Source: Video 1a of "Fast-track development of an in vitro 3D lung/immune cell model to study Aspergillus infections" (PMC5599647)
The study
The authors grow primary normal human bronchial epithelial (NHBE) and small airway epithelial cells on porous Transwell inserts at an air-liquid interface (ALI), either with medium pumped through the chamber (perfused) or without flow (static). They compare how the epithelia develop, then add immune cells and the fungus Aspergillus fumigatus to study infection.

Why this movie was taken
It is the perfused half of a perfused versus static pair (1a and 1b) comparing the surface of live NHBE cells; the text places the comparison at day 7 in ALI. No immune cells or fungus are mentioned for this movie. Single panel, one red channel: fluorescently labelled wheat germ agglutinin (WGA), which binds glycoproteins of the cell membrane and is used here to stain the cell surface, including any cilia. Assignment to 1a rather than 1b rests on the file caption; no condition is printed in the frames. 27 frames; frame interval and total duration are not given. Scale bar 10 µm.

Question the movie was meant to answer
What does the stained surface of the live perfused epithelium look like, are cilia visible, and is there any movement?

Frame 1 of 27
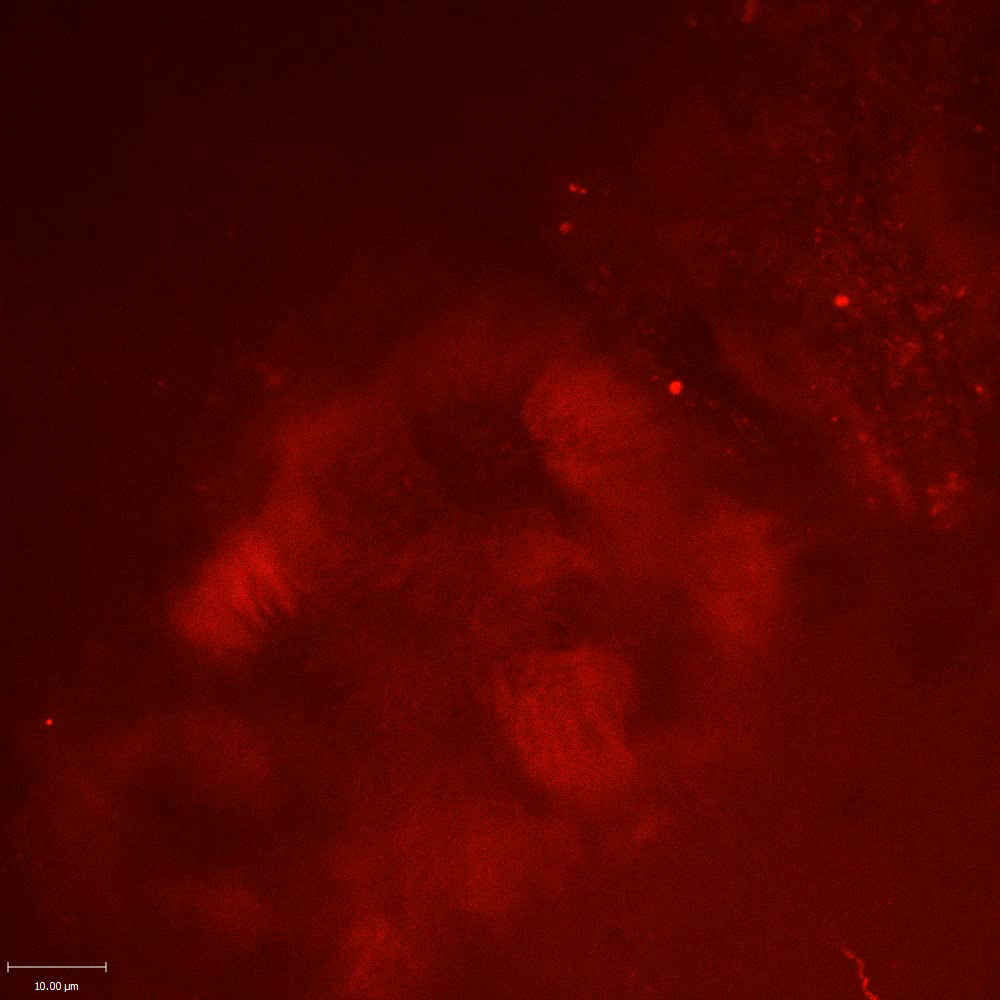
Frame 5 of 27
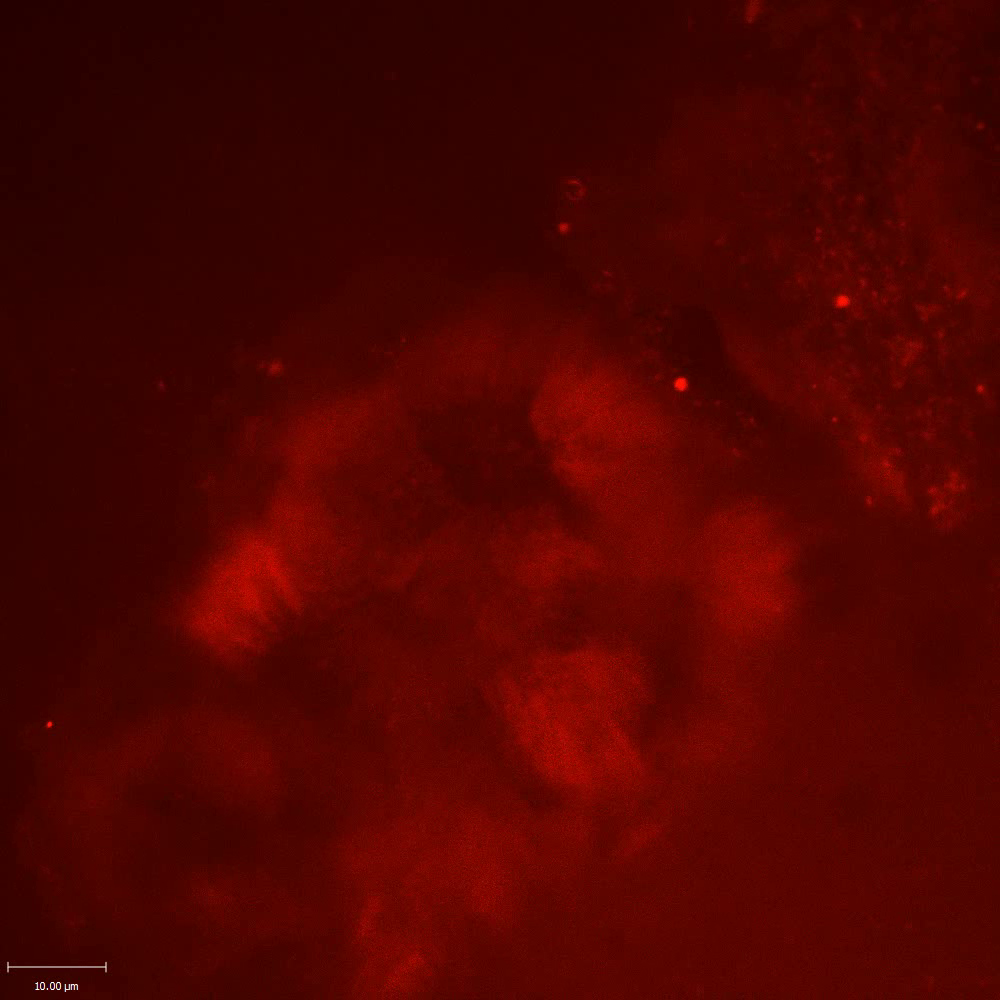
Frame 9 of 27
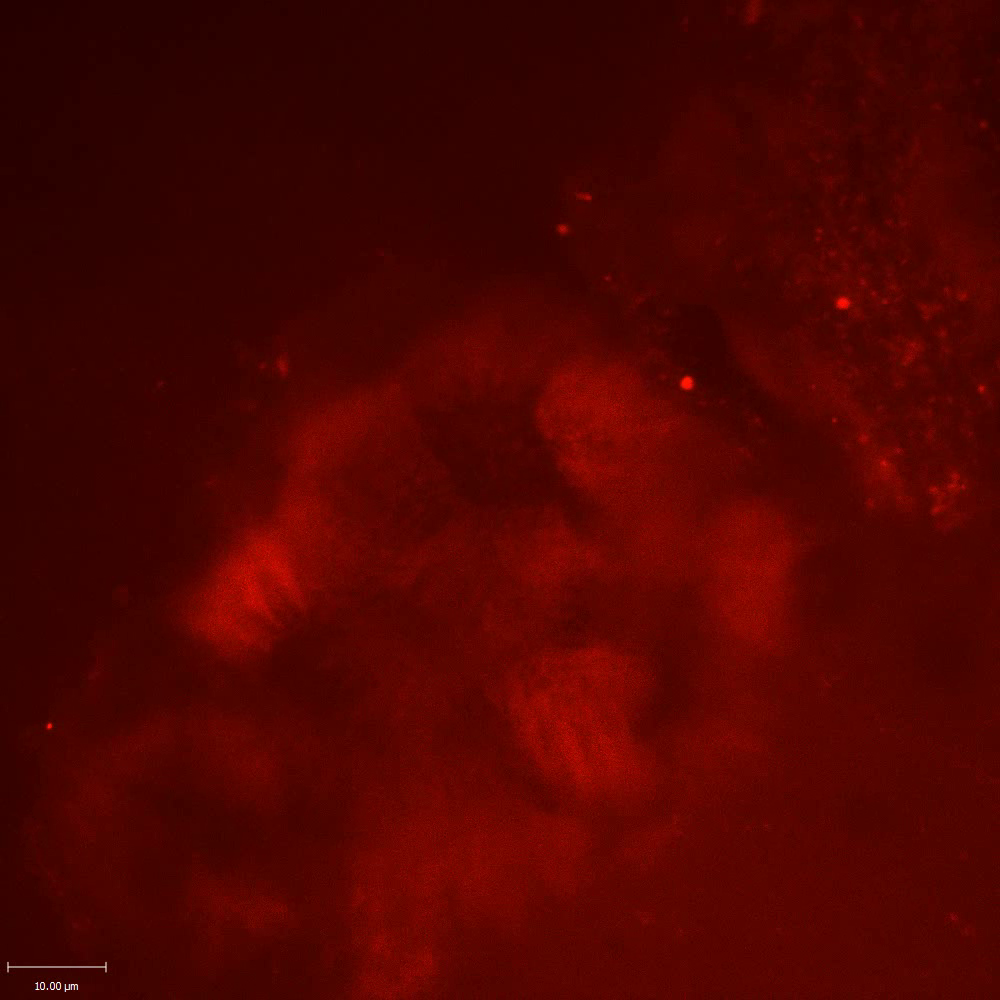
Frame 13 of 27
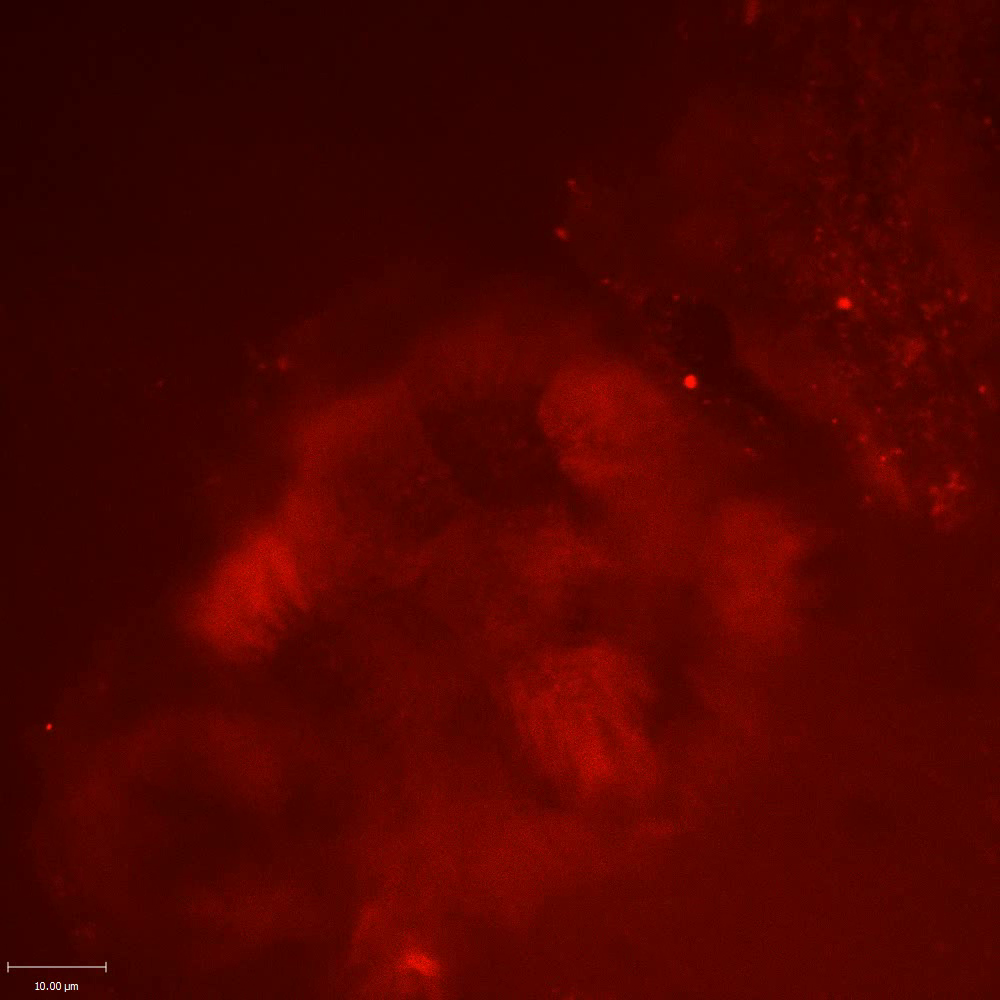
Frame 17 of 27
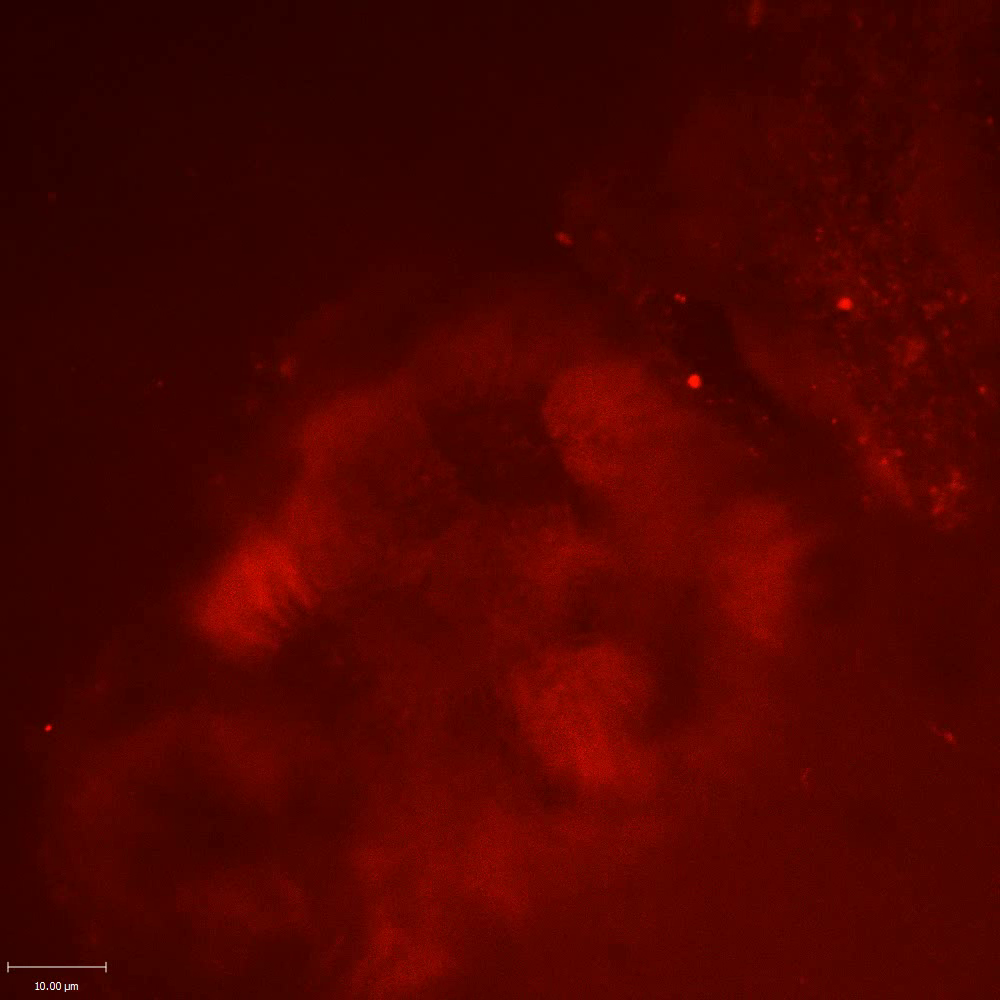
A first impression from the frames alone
A ciliated island glides at near-constant speed between almost stationary surroundings. In the frames, the droplet beside the patch, the patch-edge tuft and the central tuft all shift about 3 µm toward the granular region. The granular droplet moves only about 0.5 µm and the isolated spot on the far side has almost no displacement along that direction. The droplet covers similar distances in the first, middle and last thirds, so the motion does not look like a decaying relaxation after mounting. Stage drift would move everything equally. A dome merely rising or sinking through focus should spread or shrink its outline rather than translate it. Inference: the island is being carried, by collective cell motion, pulling from neighbours, or flow or ciliary thrust on a loosely attached cluster. A partly detached ciliated cluster moved by its own cilia would be unusual for a differentiating epithelium, but nothing here proves it.

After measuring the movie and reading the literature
Ciliated cell patch slides as one piece
In one live movie of lung-lining cells, a patch carrying tufts of cilia moves about 2.5 to 3.3 µm, nearly as one piece, past nearby material that moves much less; without timing or depth information, what moves it cannot be told.

The tests that would identify the cause could not be run: the movie has no depth stack, insert marker, frame interval or inhibitor. What follows is about one patch in one movie.

The first reader saw a ciliated patch gliding past material that hardly moves. The motion is real. From first to last frame the patch moves about 30 px right and 7 px up; its left, central and upper tufts and the adjacent droplet agree within about 4 px. That is 2.5 µm relative to the granular region and 3.3 µm relative to the far spot. Of long-lived specks, 15 of 15 in the patch move 20 px or more, while 67 of 70 in the granular region move under 10. Known shifts were recovered exactly.

The patch behaves nearly as a solid body. A fit to 14 long-lived specks finds no stretching or rotation, though 1–2% would escape it. My first fit had preselected vectors and is not relied on. The six granular specks nearest the patch move least, median 1.4 px, so the patch does not visibly push that material. Speed falls, then recovers (12.5, 8.2, 9.6 px by thirds): persistent, not constant.

Several results sit awkwardly. The granular region and far spot also move, in different directions. Specks along the upper boundary are mixed, one moving fully with the patch and others partly or downwards. Frame-by-frame synchrony could not be shown, and the low-left ring could not be assigned.

It repeats in 0 of 2 other movies. Four regions of the static culture stay within 2 px; four in Video 2 drift together. One field each says nothing about perfusion.

The cause is undecided. Passive sliding of a loosely held or separately supported cluster seems likeliest (about 55%), but two supports are inferred, not seen. Thrust from its own cilia (about 15%; my novel reading is put at 10% because it also needs a spontaneously loosened island) is known for free airway spheroids, yet nothing here links motion to beating and the comparable Video 2 cluster does not glide. Collective migration (12%) and tilt (10%) remain possible.

The source paper uses the movie for ciliogenesis and beating; Fig 1, Supplementary Fig S1 and the passages read do not report sliding. The nearest opened paper, on free ciliated spheroids, differs in preparation and in having a known drive. What remains new is a description of one sliding patch. Anyone measuring beating by frame differences here should register the patch first.

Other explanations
(1) Ciliary thrust on a partly detached cluster, about 15%. For: tufts at several edges, persistent near-rigid motion; free airway ciliated spheroids swim. Against: Video 2, the one other movie with a cilia-edged cluster, shows no relative gliding (0 of 1); no rotation detected. Needs dynein inhibition and a flow map; not available. (2) Collective migration or pulling by neighbours, about 12%. For: bronchial layers can migrate in packs. Against: no measurable internal strain. If frames are about a second or less apart, about 0.11 µm per frame is too fast for crawling (established knowledge); the interval is unknown. A one-frame wiggly particle streak hints at an exposure spanning several reversals, but sets no upper limit. (3) Tilt or height change of a fixed surface, about 10%. Against: no scaling and flat sharpness after frame 1; for: no z-stack, and the island is blurrier than the granular region, so depth differs or may differ. (4) Stage drift, codec freezing or tracking error as the whole account, under 5%: contradicted by the speck counts and synthetic recovery. Added uniform drift is not excluded. The remainder is unassigned.

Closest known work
Nearest: PMC10811512 (opened, passages), Anthrobots: free human airway ciliated spheroids, 30–500 µm, 5–50 µm/s by cilia. Same cell origin and size range; differs in being prepared as free bodies with a known drive. PMC11888266 (opened, passages): aggregated airway CiliaBots whose motion depends on cilia placement; engineered and free. PMC7542457 (opened, passages): bronchial layers stationary unless triggered, then migrate in packs; continuous layer, no sliding ciliated island. PMC6830077 (opened, passages): same group's later cells-down imaging; no sliding in passages read. PMC7468155 (opened, passages): WGA imaging of cilia; no tissue motion in passages read. Left as new: only the description of one ciliated patch sliding near-rigidly past other material in a day-7 culture, with cause unknown.

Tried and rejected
Rejected as whole explanations: uniform stage drift, codec freezing, tracking bias. Not supported: progressive refocus; island pushing the granular mass, since the nearest granular specks move least (only 6 specks nearest). Not usable: step-by-step correlations (droplet–left tuft 0.22, droplet–upper tuft 0.91, droplet–granular 0.32), so synchrony of the parts is shown over the movie, not frame by frame. Low-left ring tracking unreliable (NCC about 0.65, mixed vectors); whether it belongs to the sliding body is undecided. Boundary matches at x=792 poor, so the width of the transition is known only to about 50–70 px. My earlier rigidity fit preselected vectors and was redone without selection on displacement. Frame interval not recoverable.

